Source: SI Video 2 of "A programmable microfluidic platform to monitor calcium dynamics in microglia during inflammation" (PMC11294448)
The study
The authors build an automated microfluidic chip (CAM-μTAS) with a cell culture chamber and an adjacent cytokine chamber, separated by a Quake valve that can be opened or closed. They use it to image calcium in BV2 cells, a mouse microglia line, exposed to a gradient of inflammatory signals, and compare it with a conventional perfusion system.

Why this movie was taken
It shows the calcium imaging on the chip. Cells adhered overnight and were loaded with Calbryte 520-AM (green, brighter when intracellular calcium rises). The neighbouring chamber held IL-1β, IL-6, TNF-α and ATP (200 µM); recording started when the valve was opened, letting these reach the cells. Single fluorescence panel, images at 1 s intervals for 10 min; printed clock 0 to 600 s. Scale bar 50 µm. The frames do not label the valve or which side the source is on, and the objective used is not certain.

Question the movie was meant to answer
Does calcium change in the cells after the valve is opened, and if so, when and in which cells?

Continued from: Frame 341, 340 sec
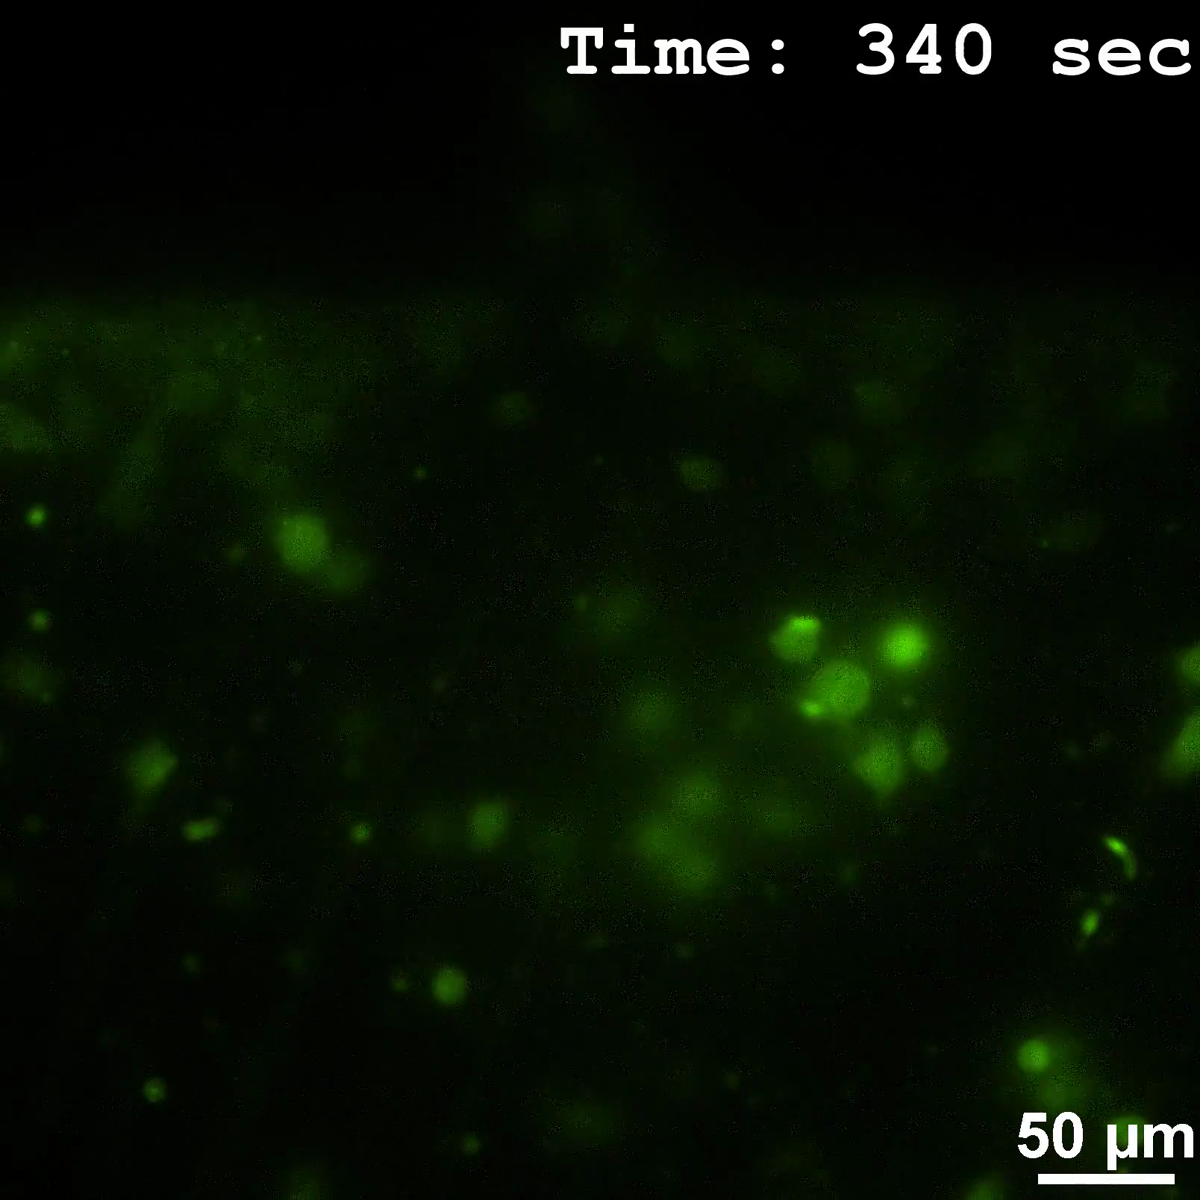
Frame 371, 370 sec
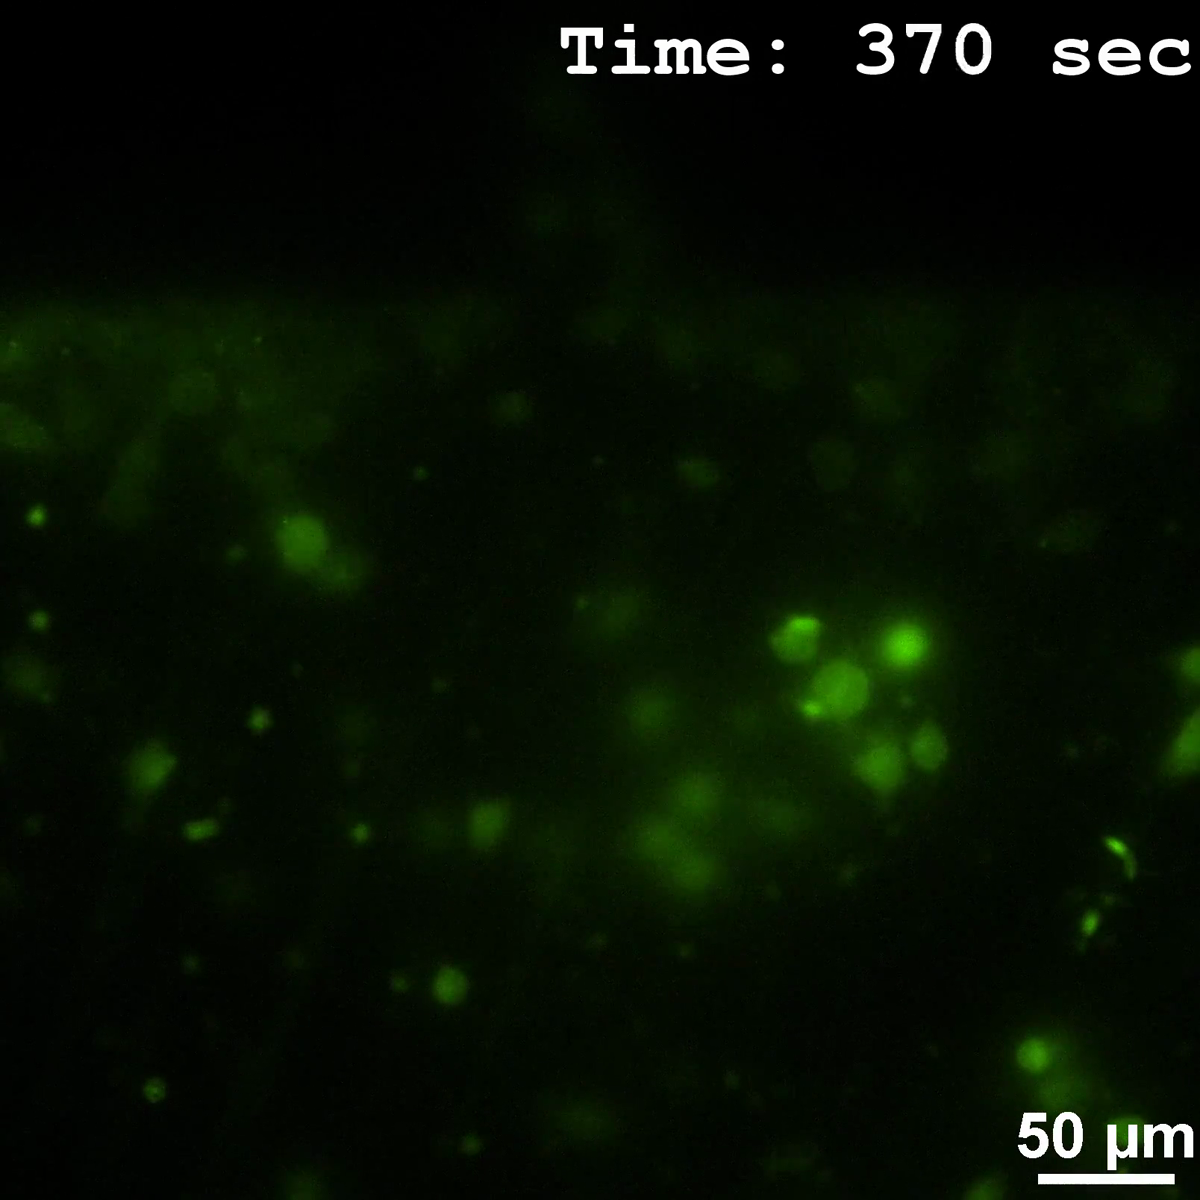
One small, rounded body starts a strong late calcium rise while other microglia give only weaker pulses. It lies roughly 150 µm from the chamber edge, near the left-hand cell, and is barely visible at 340 s. It begins to brighten around 356–360 s and is still climbing at 370 s. Because it brightens in place, a passing cell is unlikely, though settling into focus is not excluded. Earlier in the interval the cell about 65 µm from the edge fires two close pulses at about 342 and 348 s, and the smaller cell of the left pair swells gently around 356 s.

A climb over 10–15 s, slower than the spikes of the repeating cell, could reflect IP3-driven ER release followed by store-operated entry, or slow influx. At about 8 µm across, the body may be a small, poorly spread cell or a fragment, so calcium leaking through a failing membrane is also plausible. Its nearest neighbours stay flat while it climbs, which points to a local trigger or higher sensitivity rather than an arriving front.

The capped cell's cap keeps weakening faster than its body and neighbours, so its dye or calcium is still being lost.

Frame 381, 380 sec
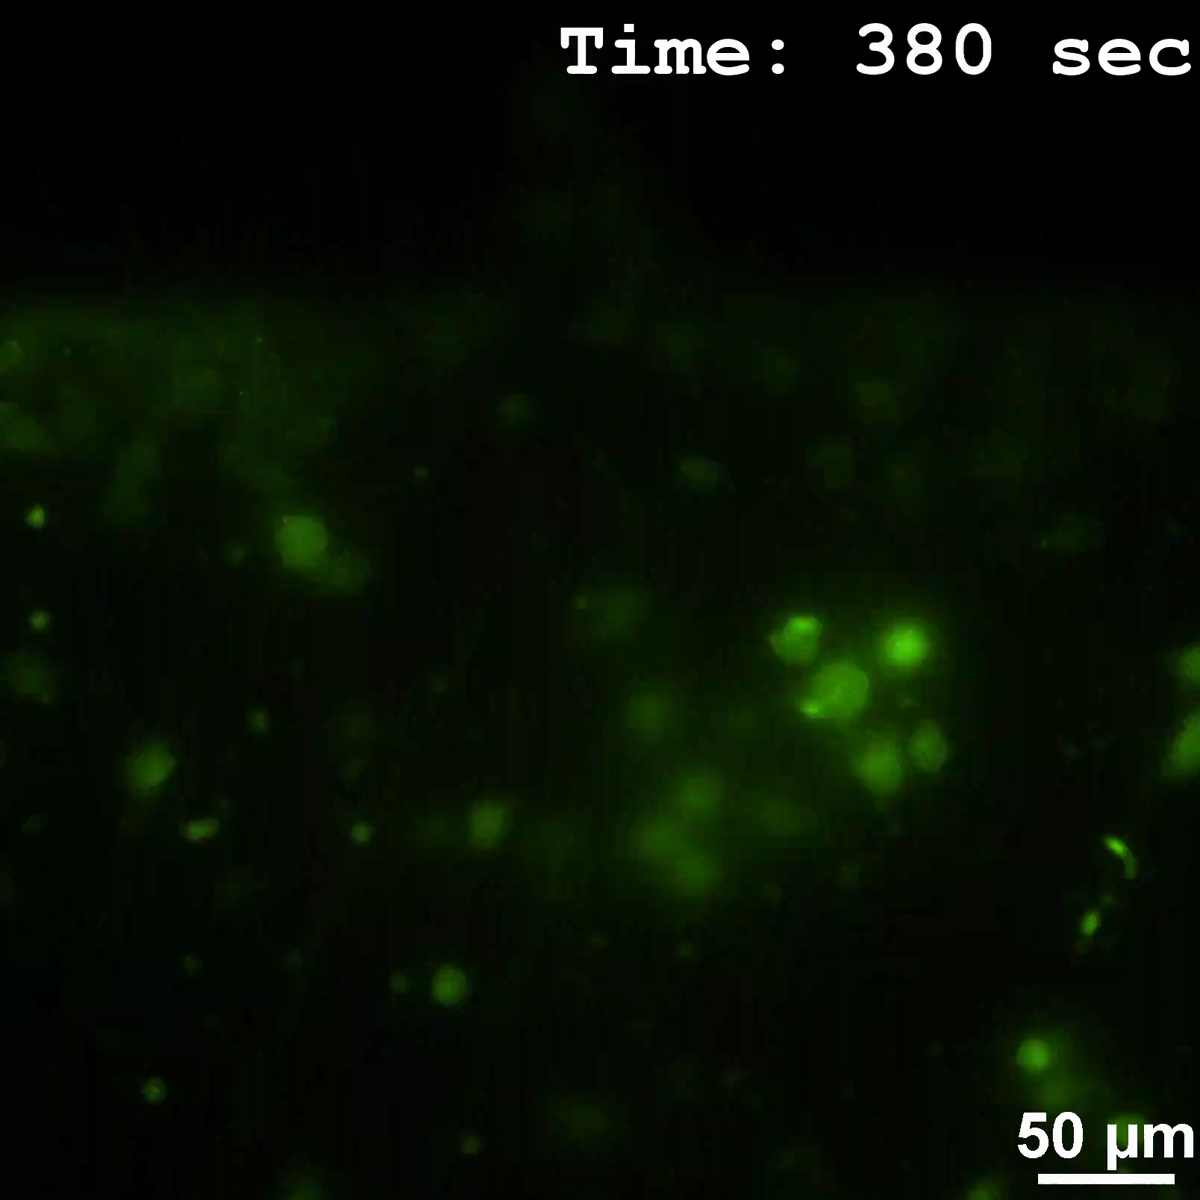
The small, rounded body near the left-hand cell ends its calcium rise. Its signal peaks at about 374 s, is falling by 378 s and has lost more than half by 380 s, while comparably small bodies nearby hold their brightness. Counting the start near 356–360 s, the event lasts about 20–25 s, much longer than the few-second spikes of the cell about 65 µm from the edge. Heavier compression at 380 s may exaggerate the last drop.

A climb, brief peak and fall fit IP3-driven ER release or short-lived influx, with SERCA and PMCA pumps then clearing the cytosol. Recovery makes a failing membrane less likely, since a persistent leak should keep calcium high, although rupture with dye loss or a shift in focus could also dim the body.

The attached microglia around it stay quiet, and the repeatedly spiking cell does not fire in these 10 s, so the event did not visibly spread. This points to a local trigger or unusual sensitivity rather than a new wave of ATP.

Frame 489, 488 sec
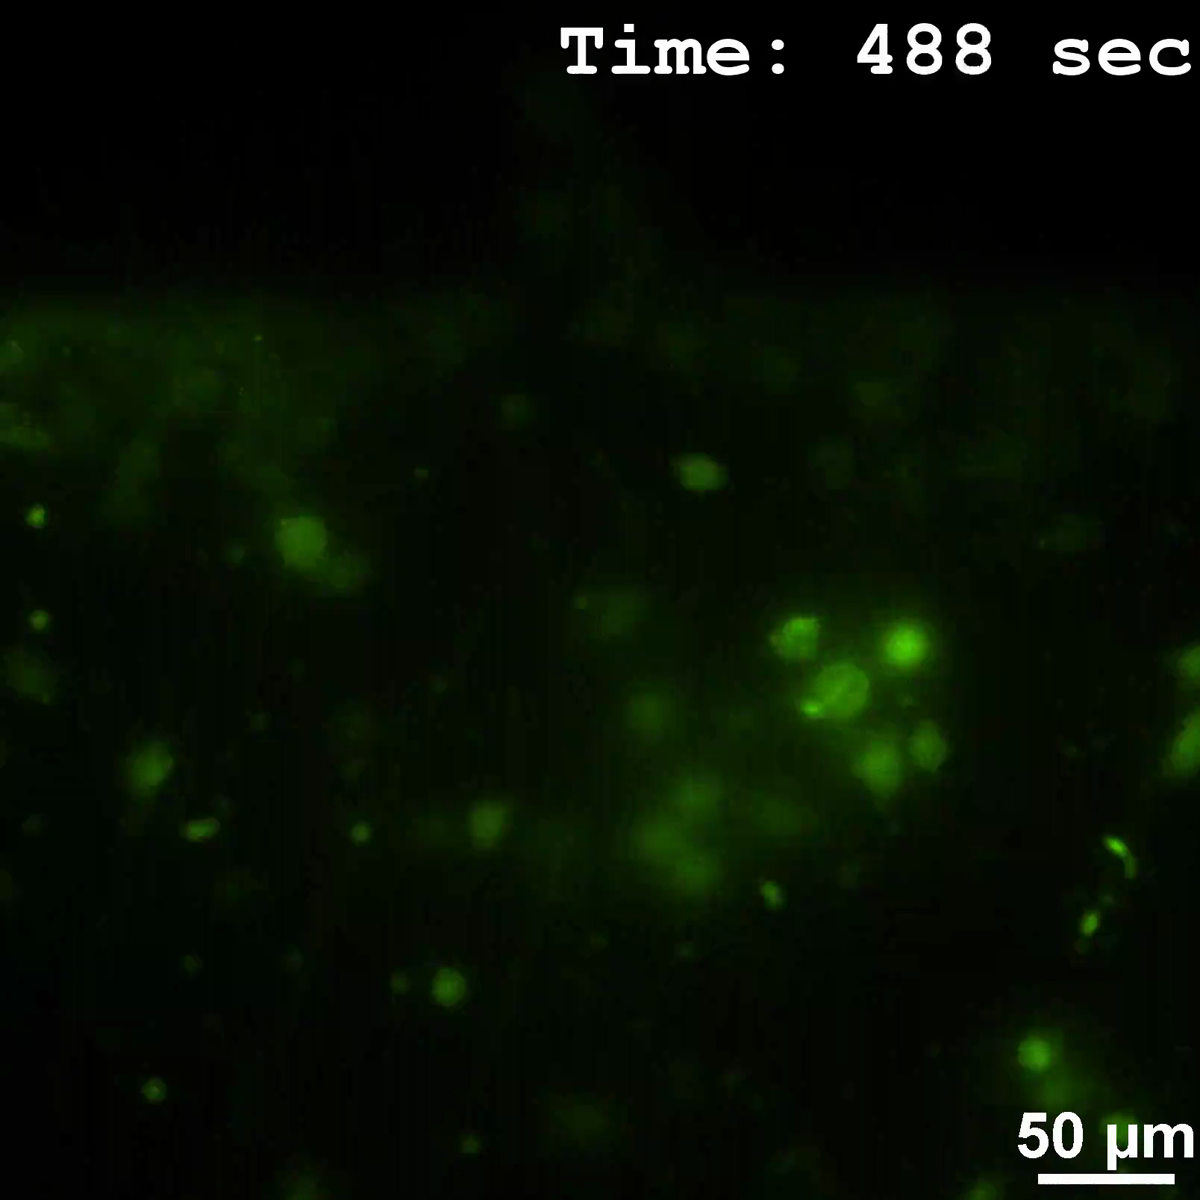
The microglia are not silent in this interval: a few fire separate calcium rises. The cell about 65 µm from the edge spikes at 424, 444, 458 and 488 s, each for about 2–4 s and at fixed place and outline. It is therefore still the repeating cell of the first minute, now slower. A cell at the far left, close to the edge, flashes at 444 s, and the smaller cell of the left pair at 478 s. A small body just below the blurred deep cluster, about 220 µm from the edge, is not evident at 452 s, appears at about 462 s and holds a plateau from 476 to 488 s. It brightens in place, so drift is unlikely, though settling into focus is possible.

The order has nothing to do with distance from the edge, and cells between them stay flat, so no front is entering. Each cell probably crosses its own threshold for IP3-driven ER release or channel opening, perhaps under low ATP, although spontaneous activity would look the same. Heavy video compression leaves most of the picture unchanged between frames here, so weak pulses elsewhere could be missed.

The small body near the left-hand cell is again barely visible, supporting a completed transient, though dye loss remains possible. Most bright rounded cells stay flat.

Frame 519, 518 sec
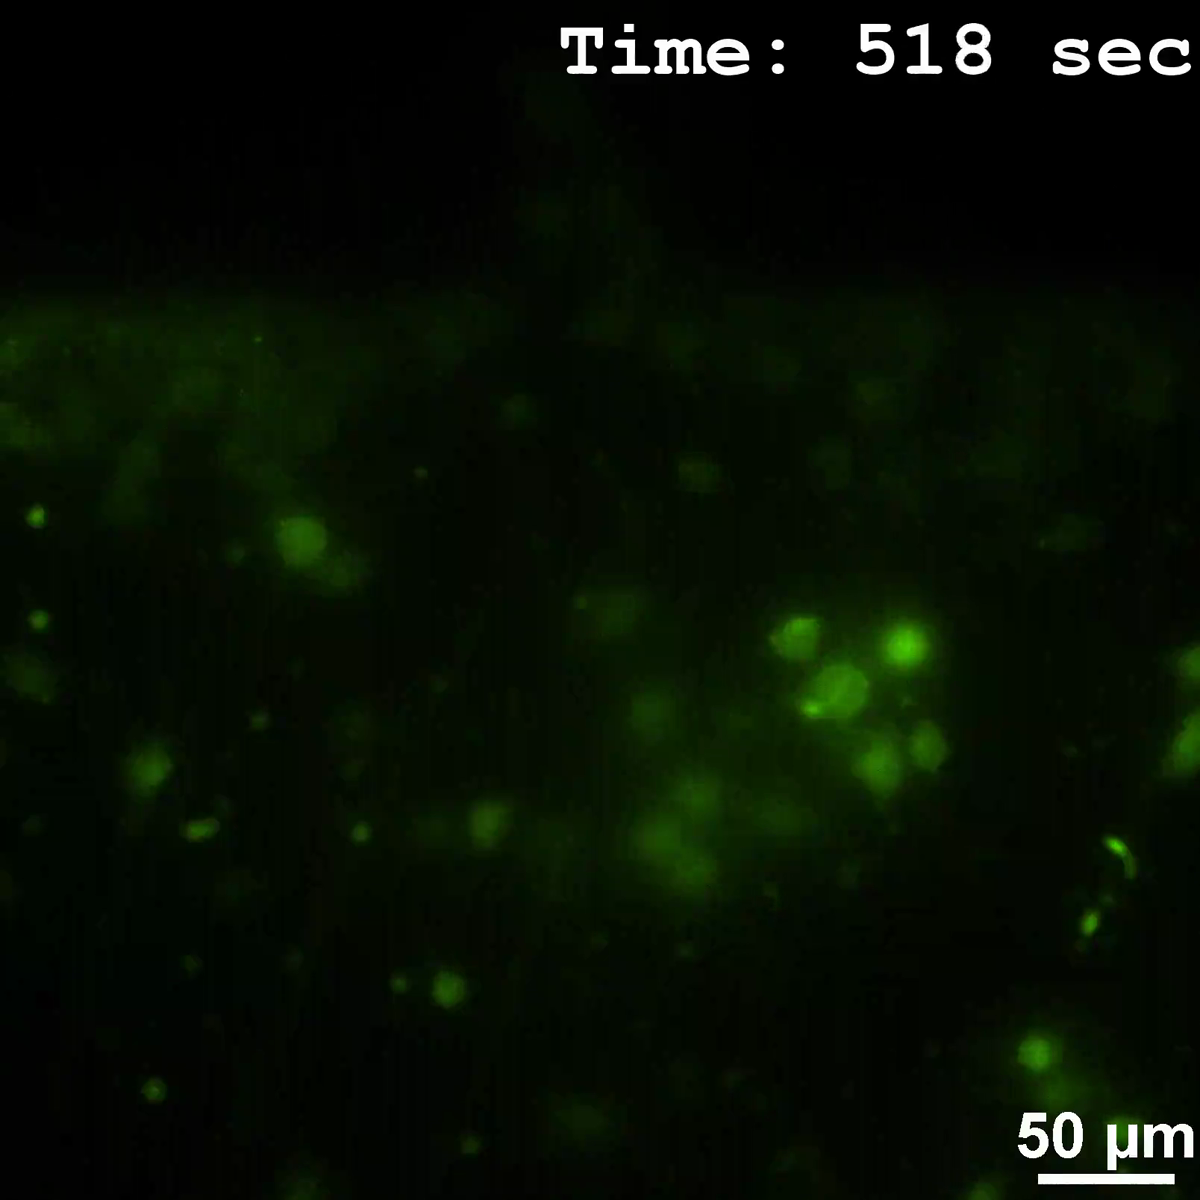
Three microglia or small bodies change calcium in this interval. The cell about 65 µm from the chamber edge, bright at 488 s, is back near its starting level by 490–492 s and spikes again, more weakly, at 512 s, keeping its place and outline. These are the latest in its long series of pulses, now 14–34 s apart. Such a train would fit IP3 receptors opening, being shut by the calcium they release, then reopening as SERCA refills the ER. Repeated channel openings remain possible. A fall within 4 s argues against sustained P2X7 entry.

The small body below the deep cluster fades by 498 s but leaves a faint outline in place, so a transient is more likely than drift.

The small body near the left-hand cell brightens again from about 506 s, holds at 510–516 s and begins to fall by 518 s. This second, weaker rise makes rupture after the 374 s event unlikely: a burst cell should not light up again. The bright cluster stays steady, so calcium activity remains confined to individual cells, with no sign of a spreading wave.

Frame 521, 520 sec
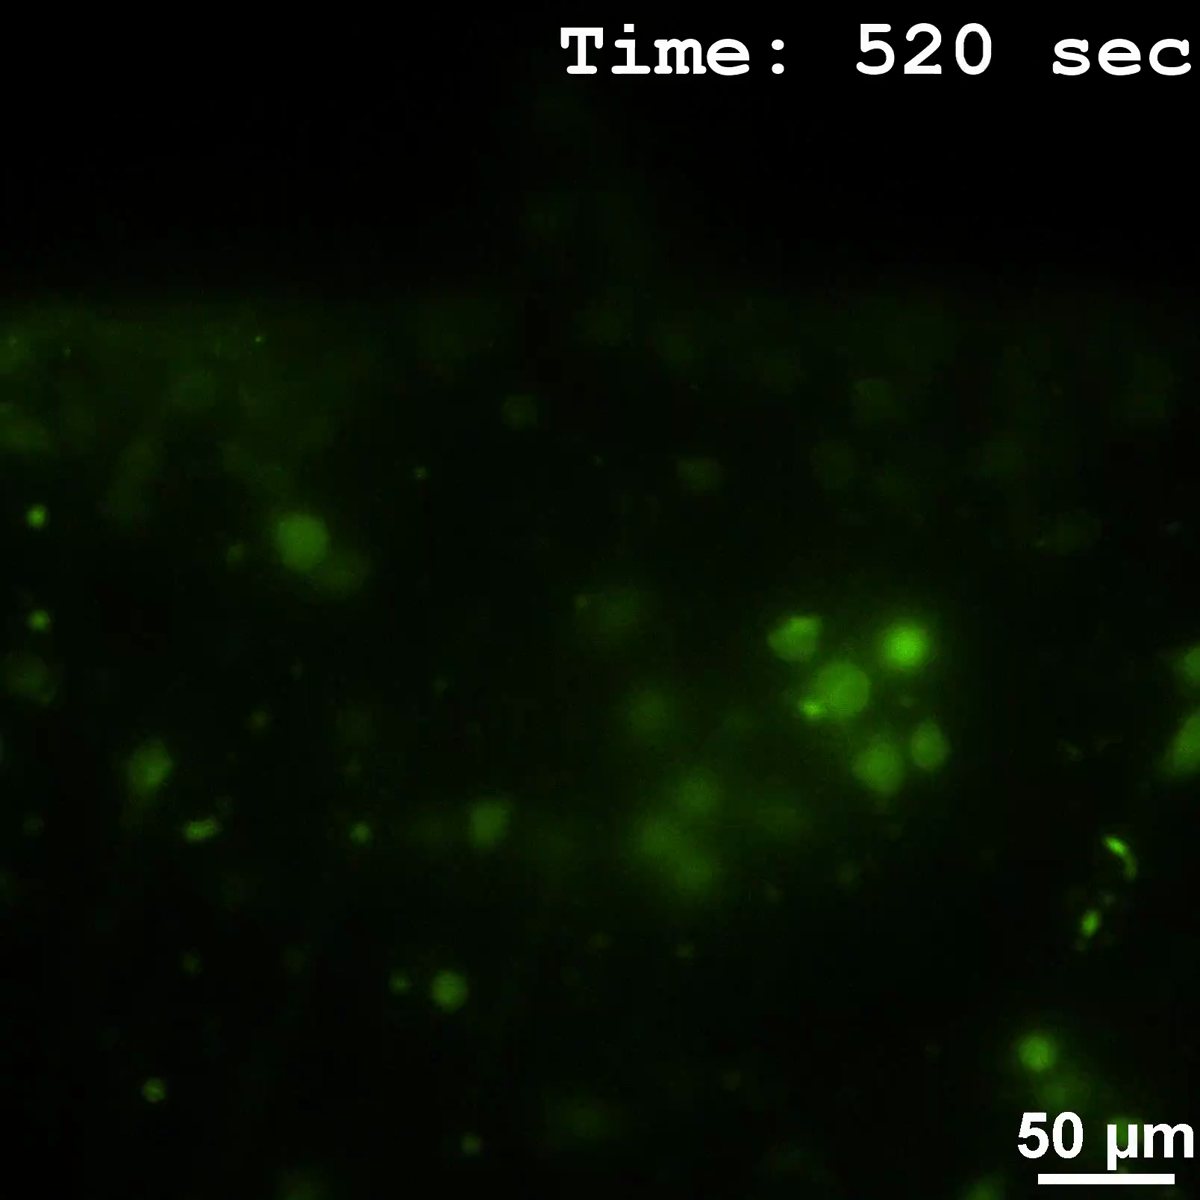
The microglia show no clear new calcium rise over these 2 s. Outlines across the cluster sharpen together, in the capped cell and its neighbours alike, without any cell gaining clearly relative to the others; this simultaneous change fits image compression refreshing, not calcium entering several cells at once.

The cell about 65 µm from the chamber edge stays dim between pulses, and its pumps are probably holding cytosolic calcium near its starting level. The small body near the left-hand cell is fainter at 520 s, which continues the decline of its second rise, although the image refresh blurs the exact timing.

The capped cell's cap is now only modestly brighter than its body and much weaker than earlier, so whatever compartment or bleb held dye or calcium has been emptying. With no shared rise among neighbours, there is still no sign of a late ATP front or of calcium signals passing between cells.

